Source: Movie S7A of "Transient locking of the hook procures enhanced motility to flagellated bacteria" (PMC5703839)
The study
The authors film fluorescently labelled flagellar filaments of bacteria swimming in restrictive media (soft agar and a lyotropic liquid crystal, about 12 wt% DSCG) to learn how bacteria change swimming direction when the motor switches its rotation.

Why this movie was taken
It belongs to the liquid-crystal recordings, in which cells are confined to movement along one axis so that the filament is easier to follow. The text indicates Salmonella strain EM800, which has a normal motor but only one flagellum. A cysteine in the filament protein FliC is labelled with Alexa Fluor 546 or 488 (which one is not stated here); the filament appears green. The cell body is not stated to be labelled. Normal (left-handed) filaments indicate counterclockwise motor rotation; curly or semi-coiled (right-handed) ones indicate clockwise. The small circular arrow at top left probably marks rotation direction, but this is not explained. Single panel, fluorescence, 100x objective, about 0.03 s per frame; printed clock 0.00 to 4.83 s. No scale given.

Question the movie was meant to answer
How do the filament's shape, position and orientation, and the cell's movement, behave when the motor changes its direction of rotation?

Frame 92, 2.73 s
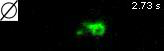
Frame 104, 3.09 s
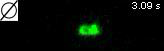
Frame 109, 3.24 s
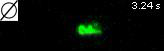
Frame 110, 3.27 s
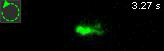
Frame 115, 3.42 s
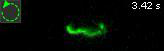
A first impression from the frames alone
The coil lies over the presumed body before a failed reversal and projects beyond it before a successful one. Frames: at 3.03-3.15 s the first coil extends from close to the spot forward by about the same distance that separated the spot from the leading end during the run, so it covers the presumed body. It then unwinds on its original side. At 4.14 s the second compact form begins well clear of the spot and reaches beyond the old leading end. It then unwinds outward and the cell reverses. Inference: the first coil may have slid back over or wrapped around the body, while the second projected freely from the motor end. The coil's position when it unwinds could decide whether the cell reverses. Known: wrapping of polymorphic filaments around the body is described in several bacteria, so the novelty would be wrapping as the branch point between resuming and reversing. There is one event of each kind.

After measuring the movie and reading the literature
Coil over the body does not prevent reversal
In four stops scored across three movies, a bacterium's single filament bunched up over the cell body before two returns and also before two reversals, and the source paper already describes the pair seen in this movie as a full turn and a half turn of the filament.

The cell swims rightward with its filament trailing left. A fluorescent spot keeps 22-25 pixels behind the leading end and rides with the cell, so it plausibly marks the rear of an unstained body.

In the first stop the filament gathers into a ring at the leading end, pushes slightly beyond it at frame 88, then moves back until 98-100% of the bright coil lies over the presumed body (frames 92-111). It leaves on its original side and the run resumes. The reader saw this correctly, though the spot is hidden at frames 101-109.

The second coil also lies over the presumed body, 96-100% at frames 134-137, and passes the leading pole only from frame 138, as the outer edge advances. At the last frame before marked clockwise rotation it is 77% over the body, against 100% at the matching frame of the first stop. So the reader's contrast exists, but it appears when outward unwinding has started.

Two other movies could be scored. In S7B, a full turn according to the authors, the coil lies over a faint body and the filament returns to its original side. In S3C the bright filament sits between dim flanks of about 5 pixels on each side at frames 128-131, then moves to the leading side and the cell reverses. Altogether the coil lay over the body in 4 of 4 stops, two returns and two reversals. Being over the body is not enough to prevent reversal. In all four the coil then shifted toward the side by which it left; this agrees with the reader, but cannot be separated from the outcome itself, so cause is untested.

I could not measure the turn of the filament base. Angular tracking gave about zero even in S7B, so it failed its control. The full-turn and half-turn reading therefore rests on the authors' description of S7A and their seven full turns, supported by where the coils start and leave. The locked hook is their inference.

Wrapping round the body is not shown: the ring has an open hole facing the viewer at frames 86-99. A brief wrap at frames 101-109 remains possible. In S7B the filament returned although the icon turned clockwise, so rotation sense alone does not explain the exit side.

Wrapping is known elsewhere as a swimming mode. The nearest account is the source paper, which names both events but does not measure coil position. What I add is a small negative result, and interest is low. Body-labelled recordings over many switches would be the proper test.

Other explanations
(1) Coil position decides reversal. For: 100% versus 77% on body at the last no-rotation frames of S7A; in S3C the bright coil shifts to the leading side before exit (left/right dim flank 5/5 px at f131, 3/10 at f140, 4/17 at f146). Against: in both scored reversals the coil lay over the body earlier in the stall, and the shift accompanies outward unwinding, so it cannot be separated from the outcome. Lying over the body is not sufficient to block reversal; whether position at the final moment has a causal role is untested. About 0.07.
(2) Filament wrapped round the body, which blocks reversal. For: two or three lobes fill the body span at frames 101-109. Against: open hole seen face-on at frames 86-99; no screw-like run. A brief wrap is not excluded. About 0.08.
(3) Time at which the motor switches back decides. For: CCW directly follows the first stop, CW the second. Against: in S7B the icon becomes CW at frame 140 and the filament still goes to its original side, although it had begun moving that way by about 134. About 0.1 alone; compatible with the best explanation.

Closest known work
PMC5703839 (source, opened) is nearest: same two events, called a full and a half turn. What it leaves out is the coil's place over the body, which I measured in 4 stops and which gives no independent rule.
PMC5711944 (P. putida, opened as passages): bundle wrapped round the body as a swimming mode, rotating, screw-like, entered from pulling without motor reversal; not a failed reversal.
PMC11853445 (review, opened as passages): wrap listed as a run state of polar flagellates; no branch-point rule in the passages read.
PMC7326100 (E. coli swarm reversals) and PMC6158295 (H. suis wrapped bundles): abstracts only; different mechanisms.
Searches: checks.

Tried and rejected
Angular tracking of the coil: failed its positive control. Body-interval score in S3C: a fixed, permissive window; it returned 100% at every frame scored (122-146) even as the coil moved to the leading edge, so I replaced it with dim flanks on both sides. Those flanks are 3-6 px at frames 128-134 and may include blur. Icon colour detection failed in several movies; icons were read from the kymograph. Spot search locked on the filament at frame 131 (x 97), so x 93 was taken from the image. S2A viewed frame by frame: the filament folds as an open U with no compact ring and no visible body, so it does not test the claim. S2B and S2C not scored.

